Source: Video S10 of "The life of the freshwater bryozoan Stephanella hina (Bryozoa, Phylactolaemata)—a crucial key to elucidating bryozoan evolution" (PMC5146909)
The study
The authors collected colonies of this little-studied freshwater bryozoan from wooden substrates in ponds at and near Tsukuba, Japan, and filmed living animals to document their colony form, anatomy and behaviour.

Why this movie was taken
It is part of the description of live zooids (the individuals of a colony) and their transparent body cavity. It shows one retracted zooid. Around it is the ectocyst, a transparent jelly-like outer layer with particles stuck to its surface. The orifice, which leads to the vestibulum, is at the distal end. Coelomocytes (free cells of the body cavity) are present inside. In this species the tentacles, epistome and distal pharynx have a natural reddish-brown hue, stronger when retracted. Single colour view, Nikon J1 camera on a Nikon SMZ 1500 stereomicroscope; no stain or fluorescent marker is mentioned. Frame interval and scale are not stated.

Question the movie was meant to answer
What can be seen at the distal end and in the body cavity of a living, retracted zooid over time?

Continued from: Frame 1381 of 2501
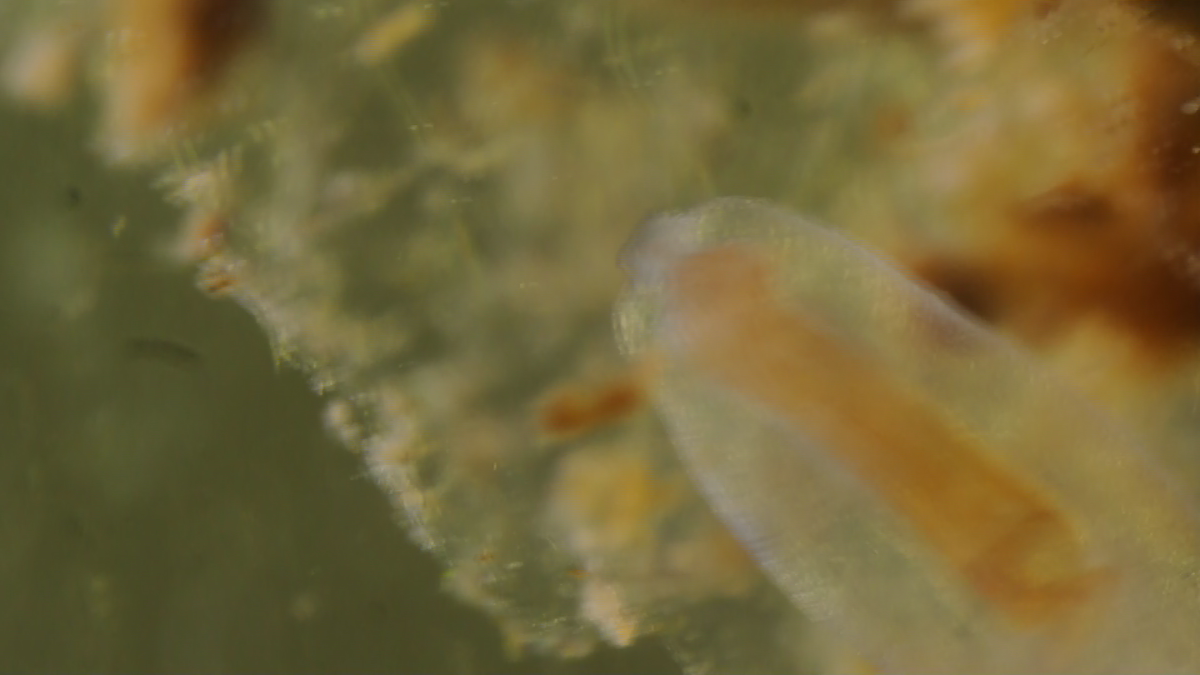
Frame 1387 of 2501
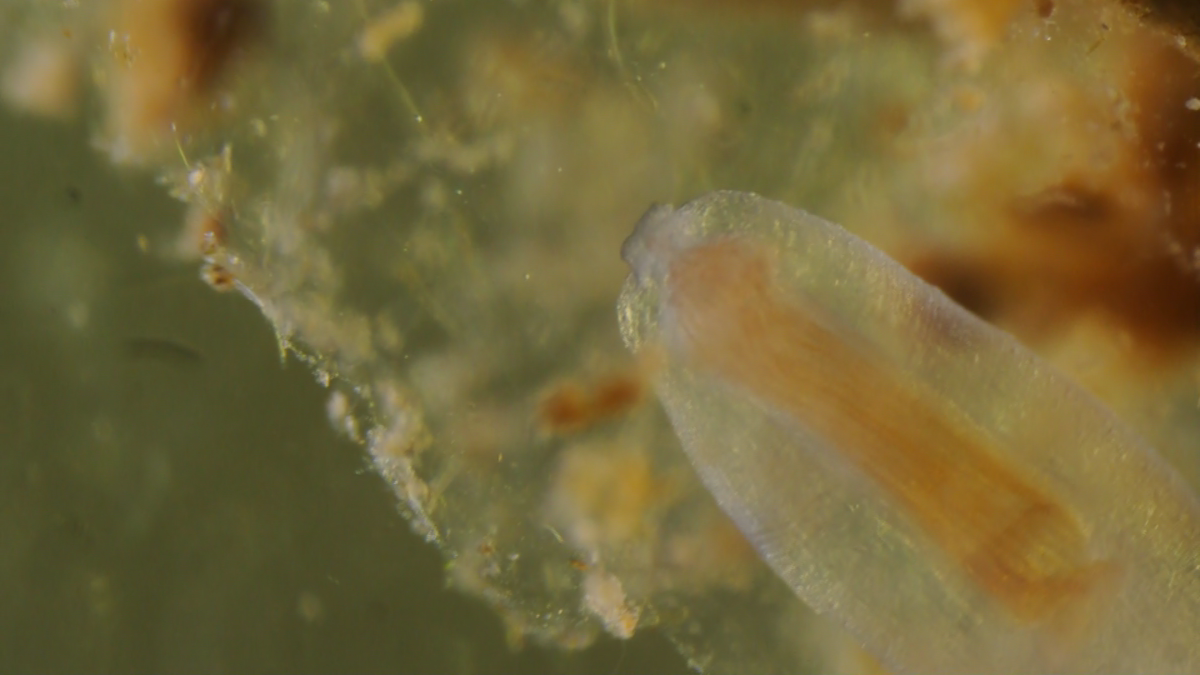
The ectocyst has finished most of its elastic recoil, and the zooid settles with it. The zooid and the debris beside it now barely shift relative to each other, so little sign of lasting deformation remains in the jelly. The specimen as a whole has not returned, however: zooid, ectocyst and substrate are left slightly displaced and turned together by about 2°, and they still slide a little as one.

With motion and defocus reduced, the distal end can be judged better. The narrow, knobbly lip and the flecked lobe beside it persist, and the shoulders are still full and rounded. The tentacle bundle keeps its length and angle within the cystid, with its parallel stripes and the darker band at its base clear again. The poke therefore caused no visible further retraction or collapse of the cystid, which weakens the idea of a strong contraction hidden by the blur. The lip looks more compact, but sharper focus alone could explain that.

Bright flecks resolve as many separate points across the body wall and perhaps the cavity. Those in the cavity probably include coelomocytes like the ones seen drifting before the poke, but these few frames are too unsteady to show whether circulation was affected.

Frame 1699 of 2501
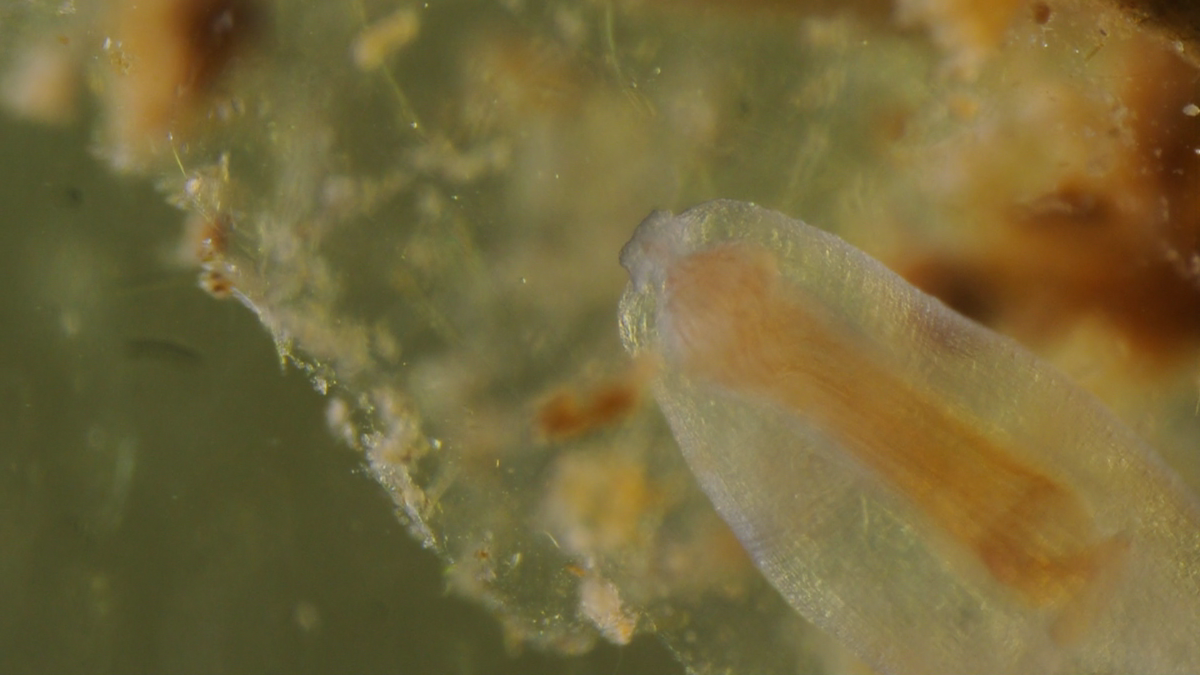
The polypide is moving again inside its cystid after the still period around the poke. From roughly frame 1500 its reddish base swings gradually across the cavity, away from the wall on the flecked-lobe side, by about 3°. The tentacle tips stay just behind the neck, but they begin to crowd into a broader, rounded head in which the stripes curve across the bundle. The bundle pivots as before, looks slightly slimmer near the base, and shows more of the pointed tissue beyond its dark band, so it may also be rotating or tilting.

The motion is slow and starts well after the poke, unlike a startle contraction. Uneven retractor tension, gut movement or shifting coelomic fluid could drive it, and a delayed response to handling cannot be excluded. The bundle hardly moves along its length, so neither eversion nor deeper retraction has begun.

The lip, shoulders and lobe keep their shape; their slight shift is shared with the ectocyst debris. Cross-striations remain along the side wall. In the cavity beside the bundle, pale coelomocytes again drift past this fixed wall pattern, mostly toward the polypide's base, so circulation continues after the poke.

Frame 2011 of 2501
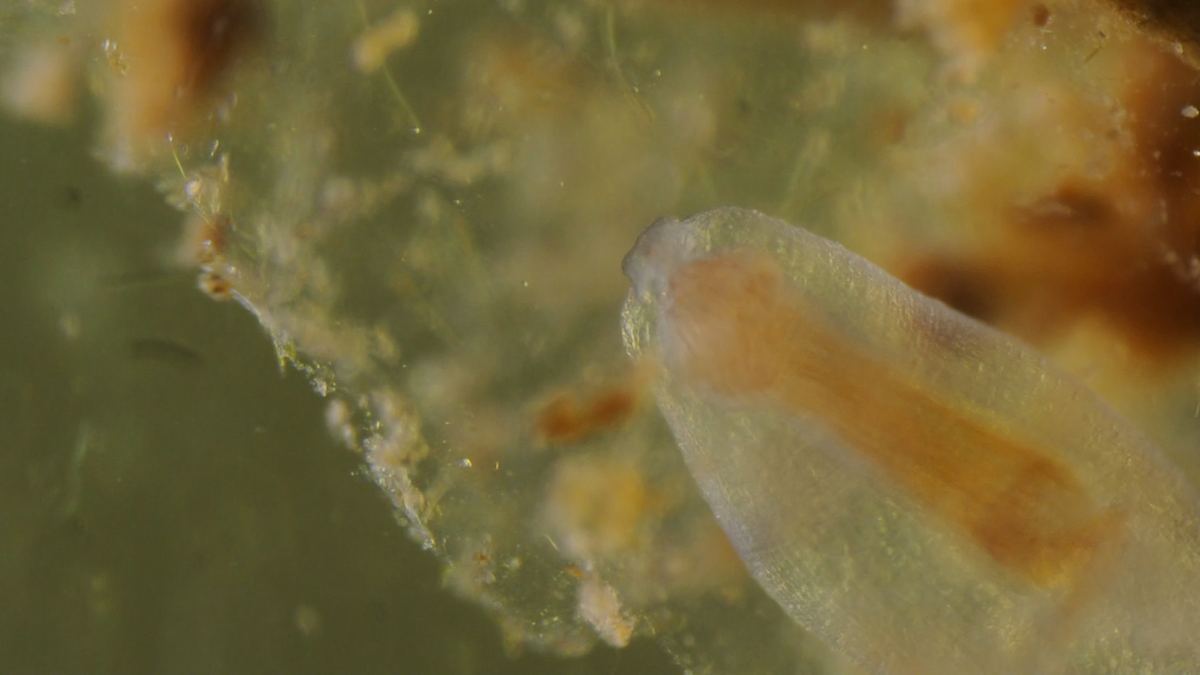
The polypide keeps pivoting slowly inside its cystid, and its distal end goes on changing shape. The reddish base swings about as far again from the wall on the flecked-lobe side, slowing toward the end of the interval, and creeps slightly toward the orifice. Meanwhile the tentacle tips, still behind the neck, form a more sharply bounded rounded head that bulges toward that wall, with a slimmer bundle behind it. Probably the turning bundle presses its tips against the closed vestibulum, so they bend or crowd inside the tentacle sheath; rotation of the bundle could look similar. No tentacle enters the neck, so this is not eversion.

The lip becomes slightly smoother and more compact, and the distal wall settles back a little while nearby debris stays almost still. This fits slightly lower coelomic pressure or mild tightening around the orifice.

Beside the bundle, free coelomocytes are now easy to tell from the wall. Around frames 1926 to 1946 two short, elongated cells can be followed across the cavity toward the bundle's base, covering about a bundle's width in roughly 30 frames, while the wall's cross-striations stay put. The coelomic fluid thus keeps circulating as the polypide turns.

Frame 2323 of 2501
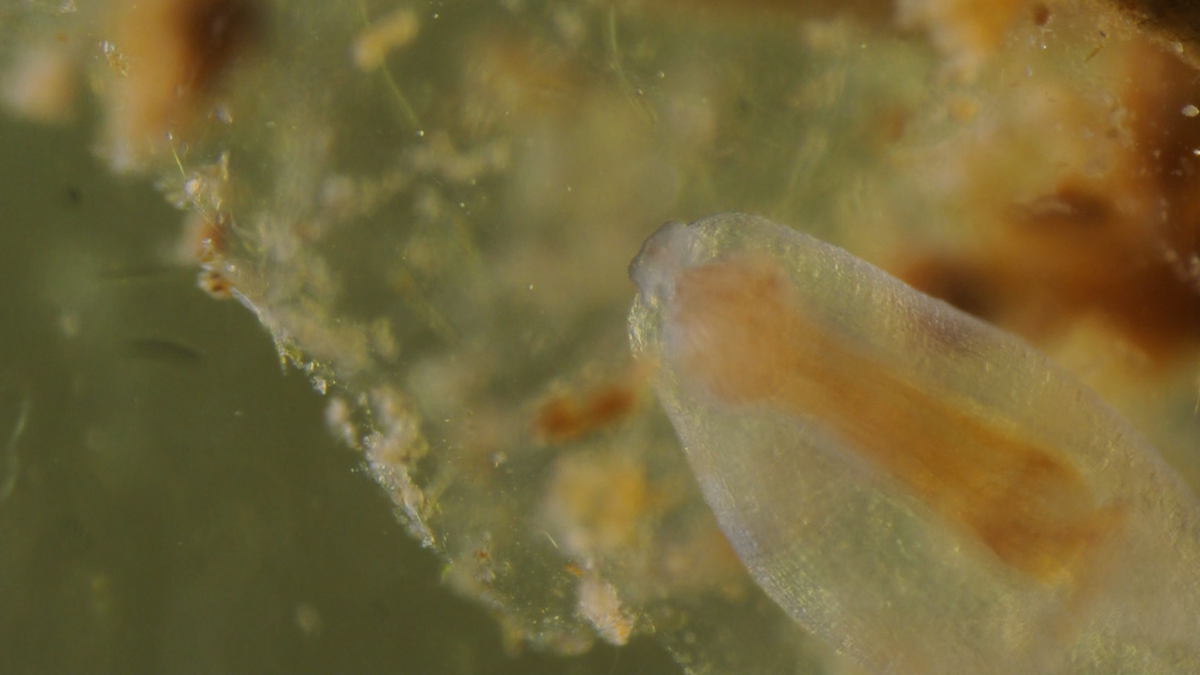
The zooid is slowly drawing its distal end back. The lip, both shoulders and the flecked lobe settle proximally together, gradually and by only a little, while the ectocyst margin stays almost still. This continues the settling noted before and again fits slowly falling coelomic pressure or mild shortening by longitudinal body-wall muscle. The lip keeps its narrow, compact shape, so further tightening of the orifice is not evident.

The rounded tentacle head moves back with the wall, whereas the redder base barely shifts and its long pivot has nearly stopped. The tips are therefore probably being crowded slightly toward a stationary base; retractor pull on the whole polypide would have moved the base too. Eversion now looks less imminent.

Coelomocytes continue to stream through the cavity: around frames 2106 to 2121 one compact cell can be followed past the fixed wall pattern toward the bundle and its base.

In or on the ectocyst, a shiny grain creeps steadily toward the zooid, and smaller specks nearby shift less, the same way. The receding tip could tug the jelly only weakly, since the ectocyst has little contact with the body wall in this species (PMC7654017), and the grain travels too far for that alone, so it is probably loose or self-moving.

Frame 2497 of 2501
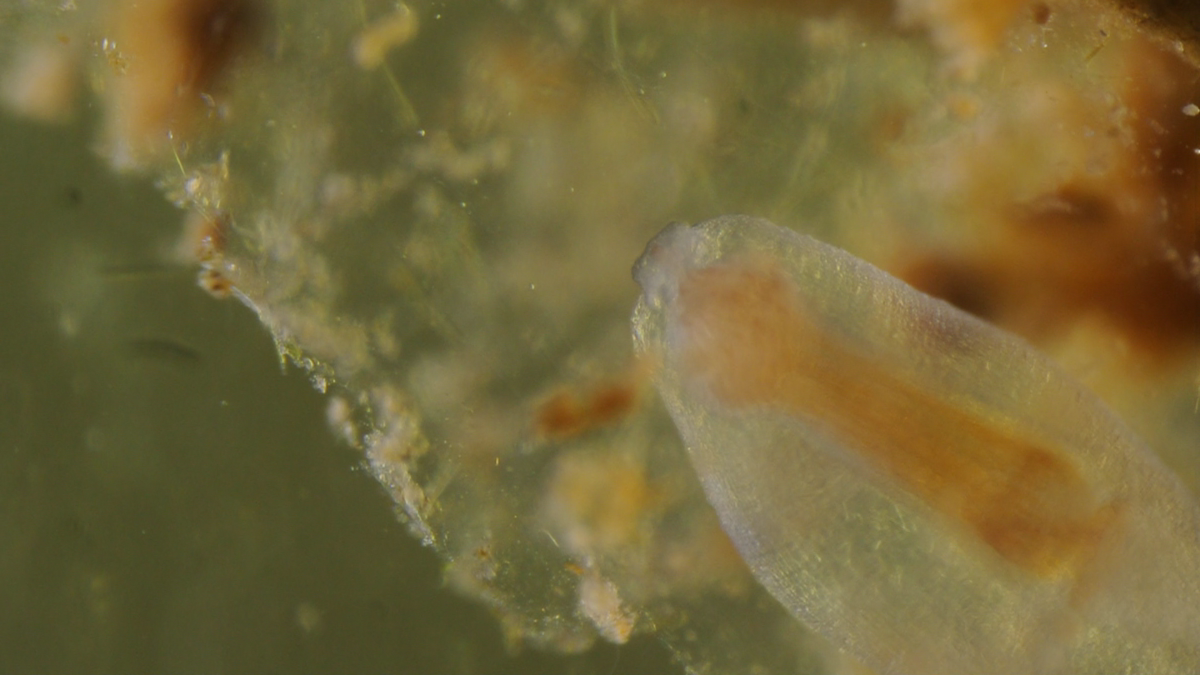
The zooid has almost come to rest, still retracted and closed. Its lip, shoulders and flecked lobe settle proximally only a trace further, little more than the nearby debris shifts, so the slow withdrawal of the tip is fading out. The tentacle head stays rounded behind the vestibulum and the redder base holds its place, which shows no new retractor pull and no start of eversion. Coelomic pressure and muscle tension have probably reached a new balance, though simple rest would look the same.

The coelomic fluid is not at rest. In the clear cavity beside the bundle many pale coelomocytes, several of them rod-like, move past the fixed, cross-striated side wall. A bright one can be followed from about frame 2421 to 2441, heading toward the polypide's base and covering about a bundle's width in roughly 30 frames. Since wall and polypide are nearly still, cilia on the coelomic lining probably drive this circulation.

Outside, the shiny grain creeps further toward the zooid and dims near a brown debris mass, while the surrounding debris stays put. Its independent path supports a loose or self-moving object, not jelly tugged by the zooid.

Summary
A retracted phylactolaemate zooid is a fluid-filled sac. Generally, retractor muscles hold the polypide inside, and body-wall muscle presses coelomic fluid to evert it. Here the polypide stays withdrawn for all 2501 frames, but the zooid is not inert. By frame 313 the rounded distal cap narrows to a blunt cone. By frame 625 it forms a knobbly-lipped neck between swollen shoulders, which creeps outward until about frame 937. That fits coelomic pressure against an orifice held narrow, though neither was measured. The push stalls by frame 1249.

The polypide's reddish base swings sideways from about frame 500 to 1249, rests, then swings again from about 1500 to 2011, while the tentacle tips stay behind the neck. Around frame 1375 a tool dents the ectocyst, which recoils by about frame 1387 with the zooid apparently unharmed; the whole specimen is left turned by about 2°. Between about frames 1540 and 2011 the tips gather into a rounded head, and the distal wall then settles back slowly until motion fades by frame 2497. No eversion occurs. Coelomocytes circulate in the body cavity before and after the poke, even when wall and polypide are still.

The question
The movie answers this largely. The distal end is clear: a closed orifice region changes from a broad cap (frame 1) to a cone (313), then to a narrow, knobbly-lipped neck (625 to 1249) that later becomes more compact and settles back (2011 to 2497). The vestibulum is only inferred, behind the lip. In the body cavity, the pigmented tentacle bundle, its redder base and a darker band probably marking the tentacle bases are plain, especially at frames 1249 to 1699.

Coelomocytes are faint in single frames but plain in motion. Pale, often rod-like flecks drift past the fixed flecks and striations of the wall, mostly toward the polypide's base, and single cells can be followed (frames 191 to 216, 401 to 421, 1301 to 1336, 1926 to 1946, 2421 to 2441). They typically cover about a bundle's width in 30 to 70 frames. A return stream was not identified.

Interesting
1. The polypide pivots sideways with little movement along its length (about frames 500 to 1249 and 1500 to 2011). Uneven retractor tension, gut movement or fluid flow could drive it. I am confident of the motion, not of its cause. Imaging the retractors and gut together in undisturbed and muscle-relaxed zooids would separate these.

2. The neck advances and later withdraws without eversion (frames 313 to 937 and 1699 to 2497). This could be an aborted protrusion or a routine pressure adjustment. Confidence in the shape change is high and in the pressure explanation moderate; the poke may have influenced the withdrawal. Filming many unpoked zooids, with phalloidin staining of orifice muscle in fixed ones, would test it.

3. Coelomic circulation continues while the zooid is motionless (frames 1249 to 1363 and 2323 to 2497), which suggests ciliary rather than muscular drive. I am confident of the flow and moderately so of its cause, since no cilia are visible. Tracking cells with muscle relaxed, then with cilia arrested, would test it.

4. The ectocyst yields to the tool and recoils within a few frames, with no visible further zooid contraction (frames 1375 to 1387). It may cushion the zooid mechanically. I am fairly sure of the elasticity, although the whole specimen also moved, and less of the protection. Calibrated indentation on a fixed substrate, with and without the ectocyst, would test both stiffness and zooid response.

